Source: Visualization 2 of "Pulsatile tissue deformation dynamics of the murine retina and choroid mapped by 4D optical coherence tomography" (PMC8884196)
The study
The authors use optical coherence tomography (OCT) at the back of the eye in living, isoflurane-anaesthetised adult mice. They compare the phase of the OCT signal between successive scans to map small tissue movements during the heart cycle.

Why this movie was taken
It shows a VLDLR knockout mouse, a model that develops neovascular lesions in the retina; a wildtype mouse was imaged for comparison. Three face-on maps sit side by side, labelled ILM (inner limiting membrane; the slab covers the anterior retina), outer retina and choroid. Colour reports axial displacement between scans relative to the photoreceptor layer, not tissue brightness. In the paper's phase images blue is posterior and red anterior motion; this movie has no colour bar, and green appears to be the middle of the scale. One volume scan was sorted by heart phase into 17 frames covering one cycle, shown as a loop, with about 7.7 ms between scans. Field about 1 x 1 mm; no clock or scale bar.

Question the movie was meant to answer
How does tissue displacement vary over the heart cycle, across the field and between the three layers?

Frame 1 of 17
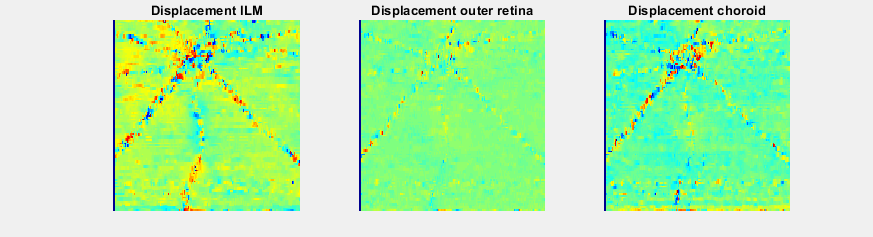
The back of the mouse eye is a layered, pulsing tissue: retinal vessels radiate from the optic nerve head across the inner retina, the avascular photoreceptors lie deeper, and the choroid behind them carries a dense, fast circulation. Each heartbeat distends these vessels and pushes on the tissue around them. Losing VLDLR lets abnormal vessels grow from the retina's deep vessels toward the subretinal space, so the experiment asks whether pulsation stays orderly across layers and near vessels. Displacement between scans, about 7.7 ms apart, reports something close to velocity, measured against the photoreceptors.

At this moment the layers are moving apart gently. Much of the anterior retina drifts anteriorly, most strongly to one side of the nerve head, while the choroid drifts mostly posteriorly and the outer retina, next to the reference, barely moves. This would fit slight thickening on both sides of the photoreceptors, either as vessels fill or as tissue springs back between pulses; the cardiac phase is not marked. A few choroidal lines at one field edge already move the other way. One vessel running from the nerve head has a posterior-moving margin, suggesting local tissue deformation. Vessel lumens and the nerve head show jumbled signs because flowing blood scrambles phase; their repetition in deeper maps is probably projection or shadowing. No lesion can be identified from this frame.

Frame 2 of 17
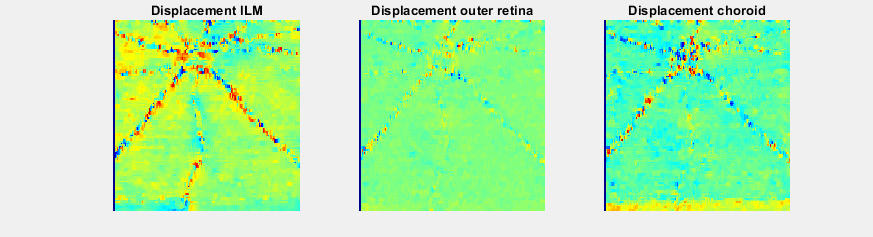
The retina and choroid continue the same slow separation, with no reversal over most of the field across this roughly 7.7 ms step. The anterior retina still drifts mostly anteriorly and the choroid posteriorly, perhaps slightly more evenly, while the outer retina stays almost still. A steady drift over two steps looks gradual rather than like an abrupt pressure pulse, but it does not tell filling from recoil.

The posterior-moving tissue flanking the vessel that runs from the nerve head persists, which strengthens the reading of real local deformation. Tissue beside one of the oblique vessels instead moves anteriorly, a little faster than the retina around it, so the retina does not respond identically around every vessel; artery-vein differences or vessel depth might explain this, but neither is identified here. Within the lumens the signs have reshuffled, as expected from flowing blood.

At one field edge both layers show the opposite motion, toward the photoreceptors. This straight strip follows the scan lines, so those lines were probably recorded at a different point of the heart cycle, rather than over a lesion.

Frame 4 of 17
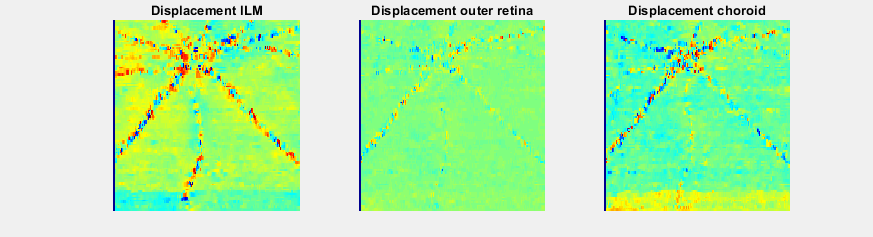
Over most of the field the retina and choroid keep separating slowly. The anterior retina still moves mainly anteriorly, the choroid posteriorly, and the outer retina stays nearly still. The tissue along the vessel running from the nerve head still moves posteriorly, now in a soft halo on both sides, so this local deformation has held its sign for several steps. A patch of anterior retina on one side of the nerve head also stays neutral to slightly posterior, against the wider drift.

The change is at the field edge, where the strip of tissue moving toward the photoreceptors has roughly doubled in width in both layers. Its growth line by line suggests that these scan lines are running ahead in heart phase and entering the next, compressive phase first. The straight front argues against a travelling pulse. Whether the slow separation is filling or diastolic relaxation remains open.

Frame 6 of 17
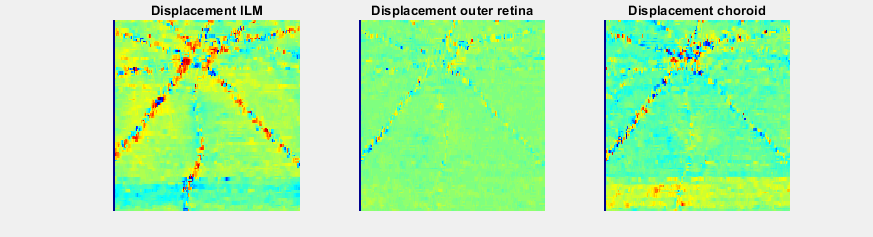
The retina and choroid are still in their slow phase. Over most of the field the anterior retina drifts anteriorly and the choroid posteriorly, with the outer retina almost still, as they have since the first frame, for roughly a third of the cycle. Tissue flanking the vessel that runs from the nerve head still moves posteriorly, so its local deformation lasts as long as the general drift.

At the field edge, the opposite motion has reached more scan lines in both layers. Its newest lines are nearly neutral in the anterior retina and weakly anterior in the choroid, as expected if tissue slows through zero before reversing. This supports a lead in heart phase there.

The reversed motion also looks faster than the drift, about twice as fast if the colour scale is linear. Because tissue must return to its starting position each beat, a long slow drift and a brief faster reversal would fit diastolic recoil followed by a systolic pulse, although no heart trace confirms the phase.

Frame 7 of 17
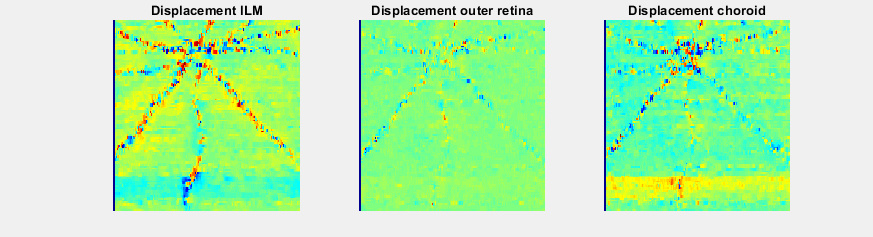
The edge of the field now shows the compressive phase finishing while most of the tissue has yet to enter it. The outermost scan lines, which moved toward the photoreceptors in earlier frames, have returned to near neutral in both the anterior retina and the choroid. The lines behind them, nearly still a step ago, have now fully reversed, the retina posteriorly and the choroid anteriorly. This onset and ending in the same order across the lines supports a heart-phase lead, rather than a fixed lesion or permanently mis-sorted strip.

The outermost lines kept the reversed motion for about five steps, very roughly 40 ms of a cycle near 130 ms. A brief, faster pulse between long slow drifts fits systole followed by diastolic recoil, though no heart trace confirms it.

Elsewhere the slow separation continues, the outer retina barely moves, and tissue beside the vessel running from the nerve head still moves posteriorly.

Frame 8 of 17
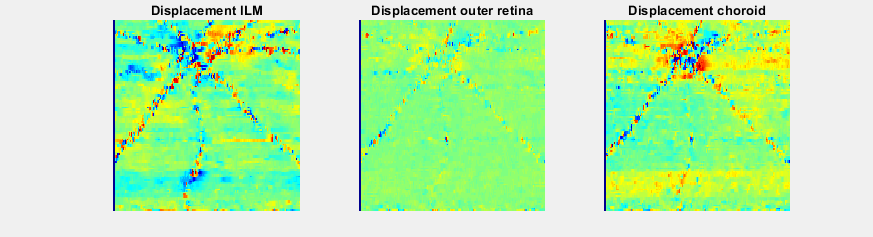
The main pulse is now reaching the tissue around the optic nerve head. Within one step the choroid there has switched from slow posterior drift to clear anterior motion, strongest beside the nerve head. Farther away the choroid on one side of the field has also turned anterior, while the other side still drifts slightly posteriorly. The wildtype recording shows the same side-to-side order, with a lag below one step, so it probably comes from the beam sweeping each line rather than from a wave in the tissue. The outer retina barely moves, apart from faint anterior motion near the nerve head.

The anterior retina does not simply reverse: tissue on one side of the nerve head now moves posteriorly and tissue on the other side anteriorly, in patches that extend beyond the vessel lumens. The anterior-moving side was neutral to slightly posterior before, so it opposes the wider retina in both phases. Phase differences between lines cannot explain this, because both sides share them. Distending retinal vessels could lift the tissue there, or the nerve head could tilt; the movie does not decide. Earlier onset near the nerve head could still reflect phase differences between lines.

The posterior-moving flank of the vessel running from the nerve head has weakened along its upper and middle stretch, suggesting that its local deformation changes with the heartbeat too.

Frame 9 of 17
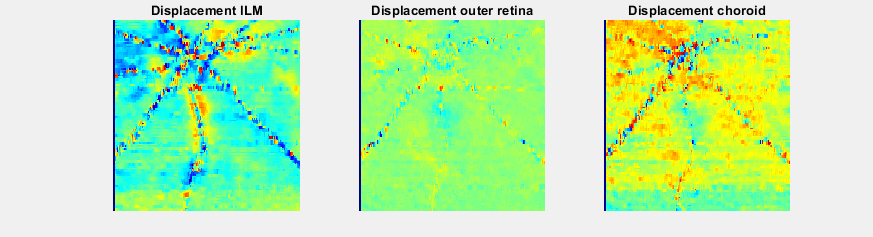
The pulse has now taken over most of the field. The choroid moves anteriorly almost everywhere, about three times as fast as it drifted if the colour scale is linear, while most of the anterior retina moves posteriorly, so the two layers close on the photoreceptors. Systolic pressure probably drives this. A choroid simply thickening within the mapped slab would move away from the photoreceptors, so the approach fits better with deeper choroidal vessels pushing forward, or with pressure compressing the layers; neither is shown.

Tissue beside the vessel running from the nerve head does the opposite: its flanks have switched from posterior to clear anterior motion, in a halo wider than the lumen. The outer retina directly beneath shows a faint posterior patch, so tissue moves away from the vessel on both sides, as expected if an artery distends. The far stretch of the same vessel lacks this halo and moves posteriorly. So does tissue along the oblique vessels, on one of them faster than the retina around it. They may be veins: at the human nerve head, veins collapse in systole [PMC10278619]. Their identity is not shown here.

One side of the nerve head still moves anteriorly in the anterior retina, so the split persists; on the other side the outer retina follows the choroid faintly anteriorly. The phase-leading edge has already resumed slow separation.

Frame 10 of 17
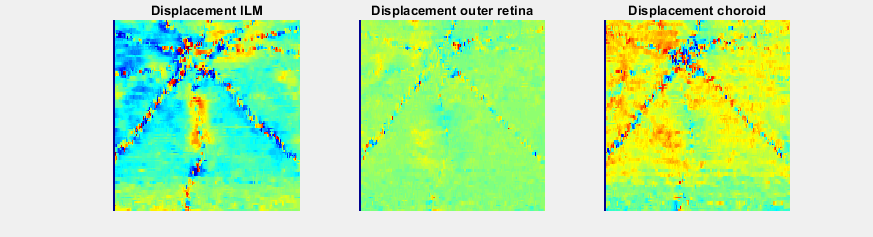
The tissue stays in the compressive phase, which is now more uniform: the anterior retina moves posteriorly a little faster across the middle of the field, while the choroid still moves anteriorly. A second step of the same motion fits a sustained systolic push rather than a momentary jolt.

The choroid does not move evenly. Its anterior motion has strengthened in a patch between the oblique vessel and the vessel running from the nerve head, where it also drifted posteriorly about twice as fast as its surroundings before the pulse. The patch is therefore more mobile in both phases, as a large choroidal vessel or softer tissue could make it. The outer retina above it moves more clearly anteriorly than a step ago, so the deformation probably reaches across the photoreceptors; a lesion there cannot be inferred from this alone.

The vessel's flanks keep moving anteriorly, while the outer retina beneath stays slightly posterior and the choroid is slower there, supporting arterial distension, although shadowing could weaken the deeper signal. The split across the nerve head persists. At the phase-leading edge, more lines have begun returning to slow separation.

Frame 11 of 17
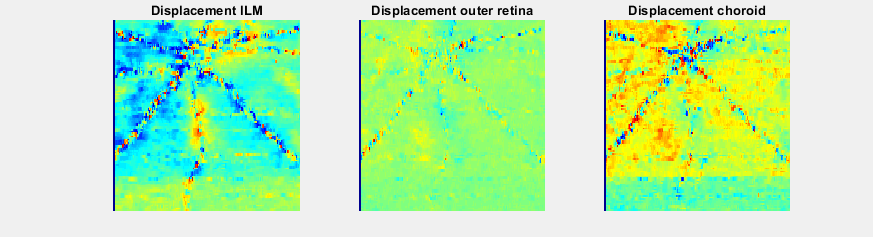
The compressive phase continues over most of the field, but the artery-like vessel is already slowing near the nerve head. Its flanks still move anteriorly, yet the halo has weakened sharply at that end and only slightly along its middle stretch. Because these maps report something close to velocity, the vessel is probably still widening, only more slowly, rather than recoiling. The lines nearer the nerve head also entered the pulse earlier, so a small phase lead could explain why that end slows first.

On the side of the vessel with the persistent anterior patch in the outer retina, the choroid moves anteriorly faster and the anterior retina posteriorly faster than on the other side. Much of this choroidal difference is timing, because this side also started later; the two sides reach similar choroidal speeds. The patch itself still stands out from tissue on both sides, so its stronger motion is local. The split beside the nerve head persists.

At the phase-leading edge, a wider band has resumed slow separation, now clearly posterior in the choroid.

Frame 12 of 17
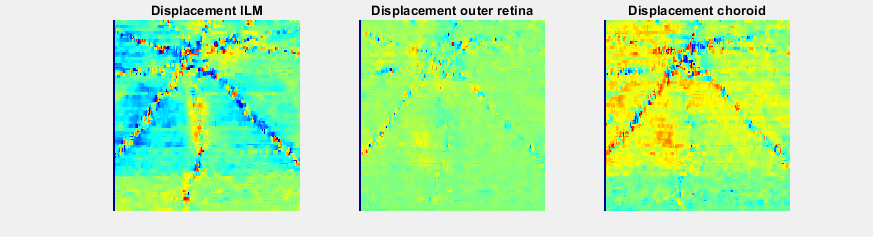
The compressive pulse is losing speed, first in the tissue around the optic nerve head. The anterior retina on its posterior-moving side has slowed, and the opposite side's anterior motion has weakened too. Both halves of the split fading together fits a shared driver, probably arterial pressure rising more slowly. This region also entered the pulse first, so a small phase lead in its scan lines could equally explain the order.

The choroid still moves anteriorly over most of the field, fastest in the patch beside the artery-like vessel, but more slowly on that vessel's other side, which also entered the pulse earlier. The outer retina over the patch keeps its anterior motion at about the same speed, so local coupling between choroid and retina lasts through this step.

The vessel's flanks keep moving anteriorly, only a little more slowly than before, so its distension and the choroidal motion appear to run together. The phase-leading edge continues its slow separation without clearly widening.

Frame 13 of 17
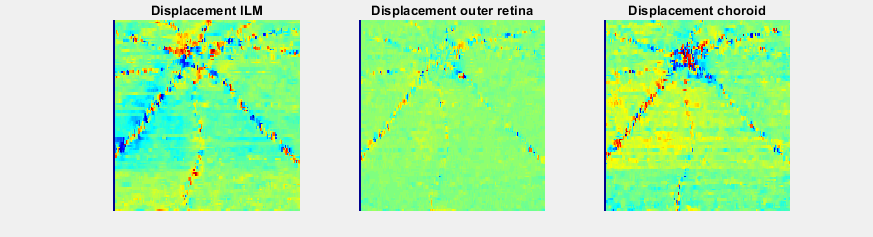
The compressive pulse is ending, and most of the tissue is close to its turning point. Because the maps report something near velocity, near-neutral motion means the layers are probably close to their greatest compression rather than back at rest. The anterior retina has slowed sharply over most of the field, the split beside the nerve head has almost gone, and the choroid there has lost its clear anterior motion.

The artery-like vessel's halo has collapsed to a faint, broken trace in the same step, so its distension has probably nearly stopped, without yet recoiling. The region on one side of this vessel finishes last: there the choroid still moves anteriorly and the retina posteriorly, while the other side is nearly still. The late side also entered the pulse later, by less than one step, and the wildtype recording has the same order, so the beam sweeping along each line explains this better than a longer choroidal push. The outer retina's anterior patch has about halved but not vanished.

Roughly five steps from onset to fading matches the pulse seen earlier at the phase-leading edge, supporting one shared cycle sampled with an offset.

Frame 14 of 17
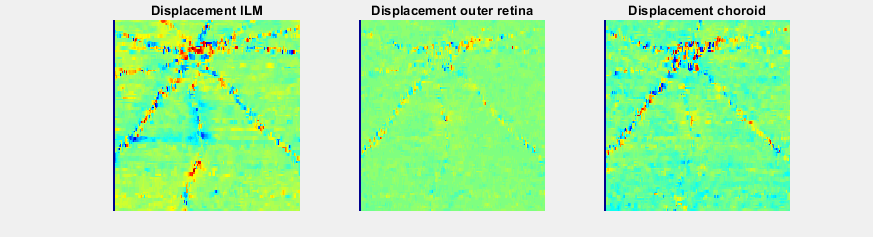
The tissue has passed its turning point and slow separation is resuming. In this single step most of the anterior retina has switched to weak anterior drift, and the choroid has lost its anterior push, now lying near neutral to slightly posterior. The side of the artery-like vessel that finished last has largely joined in, and the outer retina's patch there is still. The gentle start fits elastic recoil and falling pressure, though no heart trace confirms diastole.

Tissue flanking the artery-like vessel now moves posteriorly again along its upper and middle stretch, against the surrounding drift and about three times as fast as in the first frames. The vessel is probably narrowing, quickly at first, while the wider tissue turns slowly; the posterior flanks in the first frames were likely the slow tail of the same recoil.

A narrow band of anterior retina on one side of this vessel still moves posteriorly. It follows the scan lines, so those lines probably lag in heart phase. The outer retina otherwise stays nearly still.

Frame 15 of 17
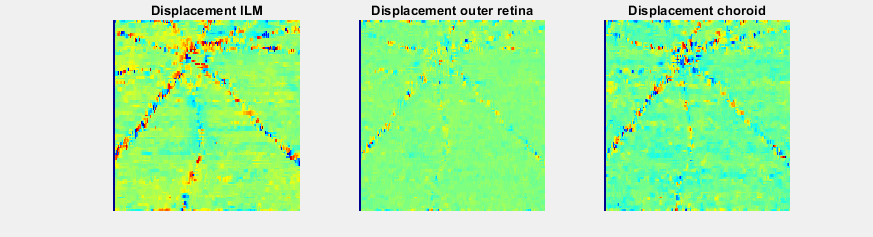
The retina and choroid have settled back into slow separation, now more evenly across the field. The anterior retina drifts weakly anteriorly and the choroid weakly posteriorly, while the outer retina is almost still. The band of anterior retina that was still moving posteriorly beside the artery-like vessel has nearly joined the rest, one step late, which supports a small heart-phase lag in those scan lines rather than a separate tissue response.

The artery-like vessel's flanks still move posteriorly, but the halo is paler and less uneven than a step ago. Its narrowing probably continues at a gentler rate; part of the earlier strength came from the lagging lines, where the whole retina was moving posteriorly. A fast pulse followed by a prolonged, weak return fits elastic recoil and vascular emptying, although no heart trace confirms diastole.

Around the nerve head, motion remains patchy, without the clear side-to-side split seen during the pulse.

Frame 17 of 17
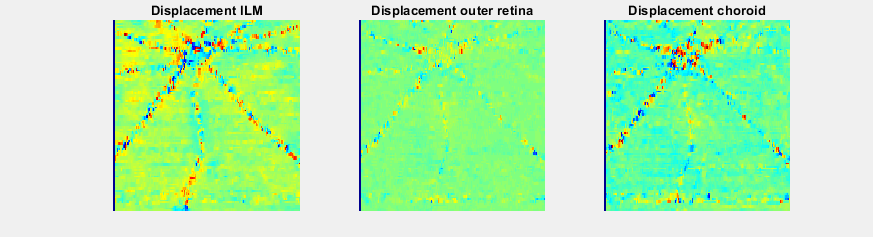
The retina and choroid keep separating, a little faster than two steps ago. The anterior retina now drifts more clearly anteriorly, most strongly on one side of the nerve head, and the choroid more clearly posteriorly, while the outer retina stays almost still. If this is diastole, recoil is still under way and has not faded as a simple elastic decay would predict; continuing choroidal outflow could sustain it. The pattern closely resembles frame 1, as expected if the loop joins one beat to the next.

The artery-like vessel's flanks remain posterior-moving, at about the rate of two steps ago, so its probable narrowing also continues. Motion in the nerve head itself flips sign between steps, so it is best read as flow-scrambled phase.

Near the phase-leading field edge, a few scan lines show mixed signs in all three layers, including the outer retina. That fits line noise better than a clear early start of the next pulse. No focal response identifies a lesion.

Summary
Each heartbeat drives blood into the retinal vessels and choroid, and the tissue yields and recovers. Taking frame 1 as 0 ms, the anterior retina drifts anteriorly and the choroid posteriorly over most of the field until about 46 ms, so the layers separate slowly. From about 54 ms (frame 8) the pulse reverses this: the choroid moves anteriorly and most of the anterior retina posteriorly. This compression is strong at 69 ms (frame 10), nearly over by 92 ms (frame 13), and replaced by slow separation from 100 to 123 ms. If the colour scale is linear, the pulse moves the choroid about three times and the anterior retina about twice as fast as the slow drift. Tissue flanking one vessel moves oppositely, which suggests an artery distending and then narrowing, fastest at 100 ms. Lines at one field edge run the same sequence earlier, probably because their heart phase was offset. The outer retina moves little, partly because displacement is measured against the adjacent photoreceptors. A brief pulse and a long recovery fit systole and diastolic recoil, but no heart trace confirms this. Simple choroidal thickening would not bring the choroid slab closer to the photoreceptors, so the push may come from deeper vessels or from pressure on the layers.

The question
The movie answers this partly. Timing and layer differences are clear: the anterior retina and choroid move in opposite directions, slowly in frames 1, 6 and 17 and faster in frame 10, while the outer retina stays near the reference. Across the field, motion differs beside the artery-like vessel, across the nerve head and in one choroidal patch (frames 9–12). Small timing differences are less trustworthy. The edge strip probably reflects a phase offset between lines. The side-to-side lag of under one step (frames 8 and 13) recurs in the wildtype movie in the same direction, as sweeping the beam along each line would produce. No travelling wave can be claimed. Without a colour bar, absolute amplitudes are unknown. The wildtype runs through the same sequence and also has patches of anterior retina moving against the rest. With one animal each, different fields and unknown colour scales, no effect of VLDLR loss can be judged, and no lesion is identifiable.

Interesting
First, tissue flanking one vessel moves anteriorly during the pulse (frames 9–12) and posteriorly otherwise, while tissue along the oblique vessels, and along the far stretch of the same vessel, moves with the surrounding retina, in places faster. This could distinguish a distending artery from veins, which in human eyes lag arteries [PMC8606136]. I am fairly confident of the motion, less so of the identity. Doppler OCT or oximetry, with an ECG, could test it.

Second, a choroidal patch beside this vessel moves more than tissue on the same scan lines in both directions, slow and fast, and the outer retina above it moves faintly anteriorly throughout the pulse (frames 9–13). A large choroidal vessel, local stiffness or a lesion could explain it; confidence is moderate for the motion and low for the cause. Repeat scans registered to indocyanine green angiography and lesion maps, in knockout and wildtype mice, would help.

Third, anterior retina on one side of the nerve head opposes the rest, weakly posterior before the pulse and anterior during it (frames 8–12), like the flanks of the artery-like vessel. Distending arterial branches might lift it, or the nerve head might tilt; confidence is moderate for the split and low for the cause. Scanning at several eye angles with lateral motion tracking could separate true tilt from projected sideways motion.

